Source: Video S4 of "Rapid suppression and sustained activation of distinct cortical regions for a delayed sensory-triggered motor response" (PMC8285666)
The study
The authors train head-restrained, water-restricted mice to report a brief deflection of the right C2 whisker by licking after a 1-s delay. They follow cortical activity with wide-field imaging, electrophysiology and optogenetics, before (Novice) and after (Expert) whisker training.

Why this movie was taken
It is one of four comparing Novice and Expert mice in hit and miss trials. This one is Expert, Miss: the whisker stimulus was given but the mouse did not lick in the response window. It is an average of 82 sessions from seven Emx1-RCaMP mice, with a red calcium indicator in pyramidal neurons, viewed through the intact skull. It shows the left dorsal cortex, tilted 24 degrees. Colour is ΔF/F0, -0.5% to +1.5% (presumably red above and blue below baseline; not stated). Green lines: Allen atlas area borders; "+": bregma. The clock counts from visual cue onset (0 ms, 200 ms long); whisker stimulus at 1000 ms (10 ms long); auditory tone at 2000 ms (200 ms long), opening a 1-s response window. 10 ms per frame, slowed 2.5 times. Scale bar 1 mm.

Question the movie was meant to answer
Where and when does cortical calcium signal change, if at all, during trials in which trained mice fail to respond?

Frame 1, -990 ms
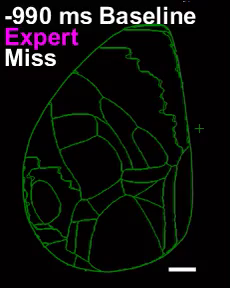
Pyramidal neurons of the left dorsal cortex are at their pre-trial reference level: every area, from frontal motor cortex to the visual areas at the back, sits near zero ΔF/F0 at -990 ms, with no patch standing out. This does not mean the neurons are silent. ΔF/F0 hides ongoing firing, and averaging 82 sessions cancels fluctuations not locked to the trial.

RCaMP in these excitatory cells brightens as calcium enters during spiking and synaptic drive, so each pixel reports pooled local population activity, somewhat delayed and prolonged relative to the spikes. The map includes primary visual cortex posteriorly, auditory cortex at the lateral edge, the barrel field in between, and motor areas in front. Input from the right C2 whisker crosses in the brainstem and reaches the left barrel cortex through thalamus. In other work, activity then spreads to secondary somatosensory and whisker motor cortex, and frontal areas such as the anterolateral motor cortex help hold and release a planned lick.

The coming visual cue, whisker deflection and tone will therefore probe successive sensory routes. Because these trained mice will not lick, the test is whether the whisker signal fails early, fails to spread frontally, or arrives without becoming a lick plan.

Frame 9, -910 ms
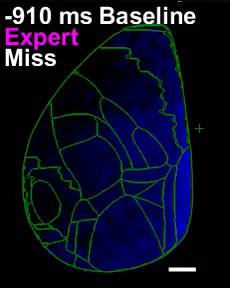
No stimulus has been given yet, but ΔF/F0 drops slightly below reference along the medial cortex. The dip is deepest in retrosplenial cortex beside the midline and weaker in medial motor and limb somatosensory areas. It later extends weakly over visual cortex, frontal motor cortex and part of the barrel field, while lateral areas, including auditory cortex, stay near zero.

The medial dip is already present at -980 ms, one 10-ms step after the flat map, and then changes little at its core. RCaMP loses calcium over hundreds of milliseconds, so pyramidal neurons falling silent could hardly produce so abrupt a start, and the uniform map at -990 ms may be a poor guide to the true baseline. Slow drift around F0 is more likely, perhaps from residual activity after earlier movement or from blood volume near the midline sinus, which alters fluorescence without any change in firing. Later sensory responses should be judged against this uneven medial-to-lateral baseline.

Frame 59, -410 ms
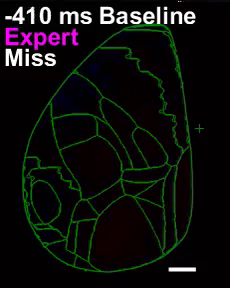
Still without a stimulus, the pyramidal populations drift back to baseline. The medial dip, deepest in retrosplenial cortex, shrinks mostly by about -740 ms and is gone by -410 ms, when retrosplenial, visual and barrel cortex sit marginally above zero. The uneven medial-to-lateral baseline I warned about was therefore transient, and later responses start from a nearly flat map.

The recovery is not uniform. The barrel field stays slightly low until about -580 ms, while mouth somatosensory cortex and adjoining lateral motor cortex are faintly raised around -740 to -660 ms, then faintly low from -490 ms. Recovery over hundreds of milliseconds fits RCaMP kinetics, but also slow blood-volume change. The orofacial swing might reflect small mouth movements in some sessions, though it is too weak to separate from residual noise.

If F0 is the pre-stimulus mean, small excursions either side of zero are expected. Nothing here shows cortex preparing for the visual cue.

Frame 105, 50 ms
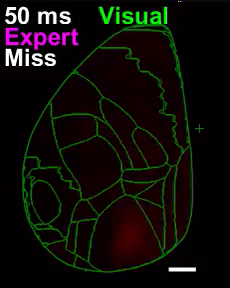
Primary visual cortex is starting to answer the cue. Its pyramidal neurons cross above baseline at about 40 ms and by 50 ms form a focal RCaMP patch in the centre-to-medial part of the area, while the higher visual areas beside it are only faintly raised. The timing suits the known route from retina through thalamus, which takes some 40-50 ms in mice. The focus probably marks where the cue falls on the retinotopic map. Visual input therefore reaches cortex in these miss trials.

A faint rise also covers nearly all other areas, including frontal cortex. It steps up within about 20 ms of cue onset, before V1 does, and then stays flat. That is too early for a signal relayed from the retina or for arousal, so stray cue light or a processing effect is likelier; leak alone would not explain the focal patch.

Before the cue, mouth somatosensory cortex and the adjoining lateral motor cortex sank further from about -260 ms, while the more medial site of anterolateral motor cortex stayed flat, so the orofacial dip I treated as near noise looks more consistent. It may reflect a still mouth. Visual cortex also dips from about -40 ms until 30 ms, starting too early to be cue-driven, so it may be residual fluctuation or a processing effect.

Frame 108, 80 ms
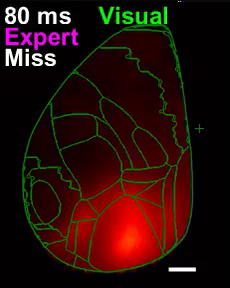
Primary visual cortex is now strongly driven by the cue, and the higher visual areas are joining in. The RCaMP patch intensifies in place between 50 and 80 ms, so the same retinotopic population keeps gaining calcium while surrounding V1 is recruited. The cue is still on, and the indicator integrates spikes over tens of milliseconds, so this climb need not mean that firing is still accelerating.

Lateral higher visual areas form their own patch by 70 ms, separated from the V1 focus by dimmer lateral V1. That argues against mere light scatter and fits separate retinotopic maps driven by V1 projections, perhaps with direct thalamic input. The anterior and medial visual areas and retrosplenial cortex brighten in a more continuous gradient, where true spread and scattered light are harder to separate.

Most of the barrel field stays near baseline, apart from its posterior edge. Frontal cortex has gained only slightly on the faint step it made at cue onset, so that early step, possibly stray light, looks separate from this graded posterior response, which grows with the delay expected of cortical recruitment.

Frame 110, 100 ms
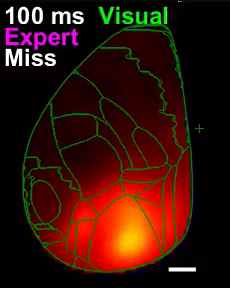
The visual network is still being recruited as a whole: between 80 and 100 ms RCaMP signal climbs steeply in the same V1 focus, and V1's anterior part catches up, going from about two-thirds to three-quarters of the focal level. Anterior V1 has risen alongside the focus since about 60 ms, so this may reflect weaker direct drive to neurons viewing other parts of the cue, horizontal connections carrying activity beyond its retinotopic site, or both; scattered light adds some blur.

The lateral higher visual areas keep their separate patch as they strengthen, and the anterior and medial areas fill in up to retrosplenial cortex. The signal flattens into a plateau beside the medial visual border without forming a clear second peak, so a relay into retrosplenial cortex, which known V1-to-retrosplenial projections would allow, cannot be told from scatter here.

Medial motor cortex near bregma rises slightly, but lateral frontal areas barely change. The barrel field stays near baseline except along its posterior edge. The strong cue response therefore remains mainly posterior so far.

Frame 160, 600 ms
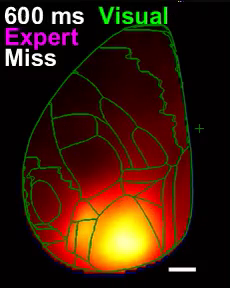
The visual response has peaked and is now decaying, at different rates in different areas. RCaMP signal climbs past the top of the scale across V1, and by about 270 ms most higher visual areas are near or above that ceiling too, so the true peak is hidden. Areas that stay on scale peak around 260-300 ms. This maximum follows cue offset at 200 ms, consistent with calcium integration, continued firing or an off response.

Retrosplenial cortex also fills in, and a weaker rise runs forward along the midline into limb and medial motor cortex near bregma. This fits known visual-retrosplenial-medial frontal connections, or brief arousal. The signal falls quickly until about 450 ms. Then the fall pauses: posterior V1 and the lateral visual areas hold steady or rise slightly until about 540 ms before declining again, and the V1 focus stays at the ceiling throughout. Passive calcium clearance would not pause, so visual neurons probably keep firing, perhaps in a weak second wave, some 300 ms after the cue ends. At 600 ms retrosplenial cortex is dimmer than at 100 ms, whereas V1 and the lateral visual patch remain brighter, so this prolonged firing is mainly visual.

Lateral frontal cortex and anterior barrel cortex stay near baseline, so the cue evokes no sign of a lick plan here.

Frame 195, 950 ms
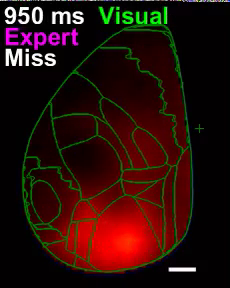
The visual network is winding down, and no population shows a build-up before the whisker stimulus due in 50 ms. From 600 to 950 ms, RCaMP signal in the V1 focus drops from near the top of the scale to less than half of that, without shifting place, and the lateral and anterior visual areas dim alongside it. Calcium clearance from neurons that have reduced their firing is the likeliest cause. The fall does not level off as one exponential decay would, so visual firing may be tapering gradually, or increased blood flow may be absorbing some of the light.

Posterior and middle retrosplenial cortex lose about half of their weaker signal over the same period, in step with the visual areas that project to them. Anterior retrosplenial, hindlimb and medial motor cortex change much less and hold a weak elevation. That front-to-back difference suggests a small, slow medial component beside the visual one, perhaps arousal or blood volume.

The barrel field and lateral frontal cortex settle near zero, so there is no visible sign of whisker anticipation or lick preparation, and the barrel field offers a low baseline for the coming input.

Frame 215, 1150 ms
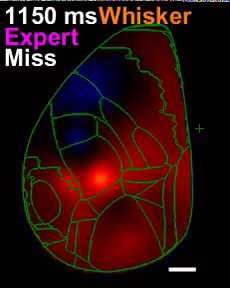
The whisker input reaches cortex in these miss trials, so detection does not fail outright at the sensory entry point. By 30 ms after the deflection, pyramidal neurons form a compact RCaMP focus in posterior barrel cortex, probably the C2 representation, with a weaker patch laterally near secondary somatosensory cortex. Both peak at 1080-1100 ms and have begun to fade by 1150 ms without migrating, as expected from a brief volley read through a slow indicator.

The signal does not become a frontal focus. Medial motor cortex rises only faintly and diffusely, and the site of anterolateral motor cortex, in the anterior secondary motor area, gains still less. More laterally, mouth somatosensory cortex, the adjoining primary motor cortex next to the tongue-jaw field, and the nose-anterior barrel border fall below baseline from about 1120 ms and deepen by 1150 ms. This probably reflects reduced firing. In other work whisker deflection lowers the firing of putative excitatory and fast-spiking cells alike in tongue-jaw motor cortex of trained mice, and lost thalamic or other long-range drive was suggested (PMC9187120), so withdrawn input may be likelier here than recruited local inhibition. Blood volume usually changes more slowly.

V1 keeps dimming, its anterior part nearly to baseline, perhaps helped by cross-modal suppression.

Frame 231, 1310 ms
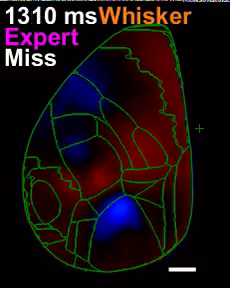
The whisker volley is dying out without being held as delay activity, while V1 moves below baseline. RCaMP signal in the C2 focus and the patch near secondary somatosensory cortex fades in place to a weak remnant by 1310 ms, consistent with calcium clearance after a brief burst. The dips in mouth somatosensory, adjoining lateral motor and nose-anterior barrel cortex are deepest around 1180-1260 ms, then shrink. That transience favours a temporary firing reduction, probably withdrawn drive or inhibition, over slow blood-volume change.

Anterior V1 dips below zero just after 1200 ms; the dip then deepens and spreads laterally along the V1 border while posterior V1 nears baseline. Whisker-evoked cross-modal inhibition is possible, but the late, continuing fall also fits post-cue suppression or delayed blood-volume absorption. The narrower negative colour range exaggerates its size.

Medial motor and limb somatosensory cortex keep only a weak, diffuse elevation. The site of anterolateral motor cortex lies within it and stays flat, so frontal cortex shows no rise suggesting a lick plan.

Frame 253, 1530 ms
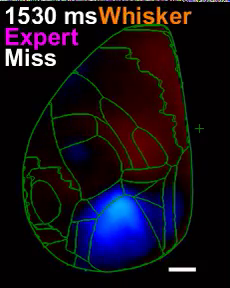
The visual network sinks further below baseline while the whisker response disappears without leaving delay activity. The V1 dip keeps its deepest point in anterior V1 and spreads steadily into posterior V1 and the lateral visual areas. Retrosplenial cortex forms a separate dip by 1350 ms, before the medial visual areas between them turn negative, so this is not simply one expanding front. The negative map now resembles the earlier visual response, and it deepens half a second after a 10-ms whisker deflection. That weakens my cross-modal inhibition idea and favours delayed blood-volume absorption in previously active tissue; in other work visual stimulation alone dims even activity-independent GFP in V1 (PMC12119086). Post-cue suppression of firing could still contribute. Anterior V1 may dip first because less cue-evoked calcium remains there.

The C2 focus fades into its surroundings by about 1490 ms. Mouth and adjoining lateral motor cortex return nearly to baseline, and the site of anterolateral motor cortex keeps the same faint level throughout, so no lick plan builds up. A weak dip persists at the nose-anterior barrel border, so my transient-inhibition reading fits that site less well. Medial motor and limb cortex hold only a faint, slightly waning elevation.

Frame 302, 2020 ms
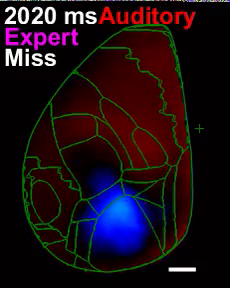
Sensory cortex is passing through a late undershoot, and the whisker area now joins it. From about 1690 ms RCaMP signal falls in posterior barrel cortex, and by 2020 ms a dip sits around the former C2 focus, continuous with the visual dip. It appears some 700 ms after the deflection, much as V1 went negative about a second after the cue. That supports delayed blood-volume absorption in previously active tissue, though lasting suppression of firing, or outward spread of the visual dip, remains possible. No sustained whisker signal bridges the delay.

The V1 dip is deepest near 1610 ms, then its anterior part eases slightly, while retrosplenial cortex recovers to a faint elevation. The anterior barrel dip briefly links with the C2 dip around 1860 ms and then fades by about 1950 ms, so it was slow but transient.

Mouth and lateral motor cortex climb slowly to just above baseline. The site of anterolateral motor cortex holds its weak level within a diffuse frontal elevation without building up, so this could be arousal or drift; it lacks the ramp or focus expected of a lick plan. Auditory cortex shows no focal response 20 ms into the tone, probably too early for this indicator.

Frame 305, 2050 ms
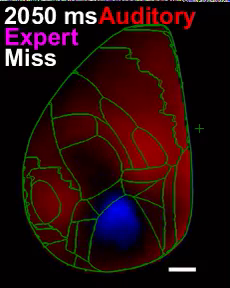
The tone now reaches auditory cortex: its pyramidal neurons brighten within and just beside primary auditory cortex, starting at 2030 ms, visibly by 2040 ms and clearly by 2050 ms. This fits fast input through auditory thalamus, delayed by the indicator's rise, so sensory drive also arrives for the third stimulus of these miss trials.

A wider excitation accompanies it. Limb somatosensory, retrosplenial and medial motor cortex gain RCaMP signal, and the barrel dip, already shrinking at 2030 ms, is gone by 2040 ms, while the visual dip retreats to V1 and its anterior border. All these areas start to rise in the same 10 ms as auditory cortex, so a wave spreading from auditory cortex is unlikely; broad thalamic input, tone-evoked arousal or a small body movement are better guesses. Blood volume could hardly recover in 30 ms, so new calcium is probably being added on top of a persisting slow undershoot.

Anterolateral motor and mouth cortex barely change, so the tone has not yet triggered anything resembling a lick command.

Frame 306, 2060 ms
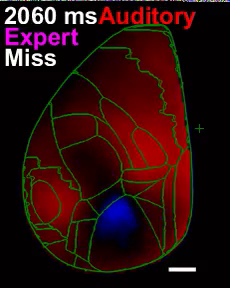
The tone response keeps growing in two separate places, auditory cortex and the medial belt of limb somatosensory, medial motor and anterior retrosplenial cortex. Over these 10 ms RCaMP signal rises in both, while most of the barrel field between them stays near zero. That supports parallel inputs rather than a wave crossing cortex from the auditory patch. The strength over hindlimb and neighbouring body cortex would fit a small startle or postural movement, which in mice can begin within about 10 ms of a sound, but tone-evoked arousal remains possible.

The V1 dip becomes shallower and retreats from its posterior and medial edges, keeping its deepest part anteriorly. A broad calcium gain added to a slow undershoot would do this, because the shallowest parts cross zero first; it need not mean that the tone drives V1 specifically.

Anterolateral motor and mouth cortex barely change, so no lick-related activation is visible yet.

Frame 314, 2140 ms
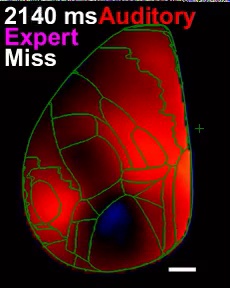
The tone now engages a broad medial network, while lateral orofacial cortex stays out of it. RCaMP signal keeps climbing in auditory cortex, with its focus at the posteromedial side of the primary area, but the climb slows after about 2110 ms. Anterior retrosplenial cortex, at first no brighter than the limb areas, gains steadily and is the strongest site by 2130-2140 ms. Medial motor cortex also brightens forward along the midline, and from about 2090 ms the rise takes in the site of anterolateral motor cortex, which doubles its weak signal by 2140 ms.

This retrosplenial lead makes a purely limb-based startle less convincing. It fits tone-evoked alerting, or auditory drive through midline thalamus and cortical connections, although retrosplenial cortex is also active during movement in other work. The barrel field still lies low between the two active zones.

The lateral edge of mouth cortex and adjoining motor cortex dips faintly around 2070-2100 ms, then returns to baseline, perhaps through brief inhibition. The anterolateral motor gain forms no focus of its own and is weaker than along the midline, so it reads as part of the general tone response; 140 ms after the tone, no lick command is visible. The V1 dip keeps shrinking toward its anterior part, as expected if calcium gain is offsetting a slow undershoot.

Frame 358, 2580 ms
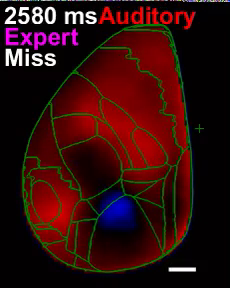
The tone response separates into two time courses. Retrosplenial and limb cortex peak near 2210 ms, then fade, whereas auditory cortex brightens again to a maximum around 2290-2360 ms at the posteromedial edge of its primary area. Because the earlier climb had slowed and the tone ends at 2200 ms, this second rise is probably an offset response. By 2580 ms much of retrosplenial cortex is near baseline, while auditory cortex keeps a moderate signal, consistent with calcium clearance after firing subsides.

The V1 dip vanishes by 2290 ms, then returns from 2430 ms and extends across V1's anterior border. At 2580 ms it is still only about half as deep as just before the tone took effect, so a slow undershoot uncovered as tone-evoked calcium falls is enough to explain it.

Frontal cortex follows the medial network: the site of anterolateral motor cortex levels off around 2150-2250 ms at about a quarter of the scale, then declines, with no later climb of the kind licking would bring. Lateral mouth cortex dips again near 2210 ms, so the decrease I called brief recurs. Mouth and nose cortex then rise modestly until about 2500-2600 ms, perhaps with small orofacial movements.

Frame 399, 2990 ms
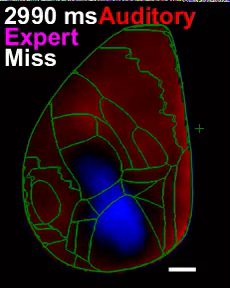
The response window is closing without a lick plan, as the tone-evoked excitation dies away and the visual-to-barrel undershoot returns. RCaMP signal in auditory cortex falls steeply until about 2790 ms, then slowly, as expected from calcium clearance. Limb, mouth, nose and frontal cortex dim too, so neither the modest orofacial rise nor the frontal tone response grows into lick-like activation. Only retrosplenial cortex beside the midline brightens again weakly, perhaps through arousal or residual drift.

The V1 dip deepens and extends posteriorly. It spreads further over the anterior visual areas by 2720 ms and reaches well into barrel cortex by 2850 ms, before nearly levelling off by 2920-2990 ms. V1 and the anterior visual areas stop at roughly two-thirds of their pre-tone depth, so an older undershoot uncovered by fading tone-evoked calcium can account for them. Barrel cortex, in contrast, sinks below its pre-tone level and over a wider area. There something is probably added: fresh blood-volume absorption, perhaps after tone-evoked arousal, or genuine firing suppression. Calcium fluorescence alone cannot separate these.

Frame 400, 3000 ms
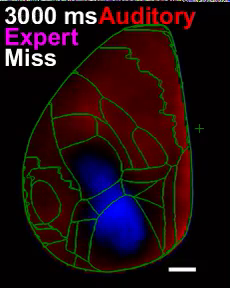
The cortex does not visibly change over these last 10 ms. The undershoot keeps its depth and outline across V1, the anterior visual areas and posterior barrel cortex, while retrosplenial cortex, the mouth-nose border and frontal cortex stay weakly raised. Stability over one frame fits a slow process but cannot separate blood-volume absorption from reduced firing.

The one-second response window therefore ends without a focal rise in anterolateral motor cortex, which held a flat, weak signal through the delay and only shared in the broad tone response. Across the trial, cue, whisker and tone input each reached their sensory areas, and the C2 volley also reached a patch near secondary somatosensory cortex. Pyramidal neurons there showed no sustained delay signal. In the matching Expert hit movie, medial and anterolateral motor cortex instead climb steadily through the delay to the top of the scale, and the whisker-evoked rise is larger: the miss response is roughly two-thirds as big at C2. These misses therefore probably combine a somewhat weaker whisker volley with a failure to turn it into a lick plan. Session averaging could hide variable frontal activity.

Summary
Pyramidal neurons in each sensory cortex answer their own cue, presumably through thalamus, and RCaMP reports their pooled calcium, slower than the spikes. Before the cue there is only weak drift. V1 answers the cue by 50 ms, higher visual areas join by 70-80 ms, and a weaker rise reaches retrosplenial and medial motor cortex. The signal saturates the scale near 270 ms, pauses in its fall around 450-540 ms, then declines until the whisker stimulus. By 1030 ms the deflection excites a focus in posterior barrel cortex, probably C2, and a patch near secondary somatosensory cortex, both peaking at 1080-1100 ms. Both fade without lasting through the delay, while mouth somatosensory and adjoining lateral motor cortex dip, deepest around 1180-1260 ms. The more medial site of anterolateral motor cortex stays weakly raised and flat. V1 falls below baseline from about 1200 ms, and barrel cortex follows from about 1690 ms. The tone drives auditory cortex from 2030-2050 ms together with limb, retrosplenial and medial motor cortex, and by 2140 ms the anterolateral motor site shares weakly in this. It fades after 2360 ms, and the visual-to-barrel undershoot returns by 3000 ms, probably part vascular and part neuronal.

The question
Answered for where and when. Calcium rises in visual cortex from 50 ms (80 ms frame), in barrel cortex and near secondary somatosensory cortex from 1030 ms (1150 ms frame; weak remnant at 1310 ms), and in auditory and medial cortex from 2030-2040 ms (2060 ms frame). It falls in mouth and lateral motor cortex after the whisker stimulus (1310 ms), and later in visual and barrel cortex (3000 ms). No frontal build-up spans the delay; the frontal tone response is broad and transient. In the matching Expert hit movie, medial and frontal cortex climb to the top of the scale before the tone, the whisker-evoked C2 rise is about half as large again, and the orofacial dip is about three times deeper. Misses therefore probably reflect a somewhat weaker whisker signal that does not become a lick plan. Showing that either difference causes the miss needs perturbations, and averaging hides trial variability.

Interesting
1. Mouth and lateral motor cortex dip after the whisker volley even though no lick follows, but only about a third as deeply as in Expert hits and about as weakly as in Novices. So the dip is not a sign of failed detection. In other work whisker deflection lowers firing of putative excitatory and fast-spiking cells in tongue-jaw motor cortex of trained mice, which may restrain early licking (PMC9187120). A stronger dip may mark trials in which the whisker signal is used. The dip is fairly certain, its cause uncertain. Test: record thalamic input and identified cell types there with jaw tracking, and grade the dip against trial outcome and no-whisker trials, since these areas also drifted low before the cue.

2. The undershoot is deepest in anterior V1, not at the cue's central focus, and it also occurs in Novice movies, so it is not specific to misses. Visual stimulation dims even activity-independent GFP in V1 in other work (PMC12119086), but pure blood-volume absorption should follow the strongest activity, so suppression of the surrounding V1 may contribute. Confidence is low, because lingering calcium may mask a dip at the focus. Test: image calcium-insensitive red fluorescence and haemoglobin absorption, with V1 spike recordings.

3. Auditory cortex brightens again around 2290-2360 ms, after the tone ends, while retrosplenial and limb cortex fade. An offset response is moderately likely; delayed movement or arousal is possible. Test: vary tone duration and track pupil and body; an offset response should shift with tone end.

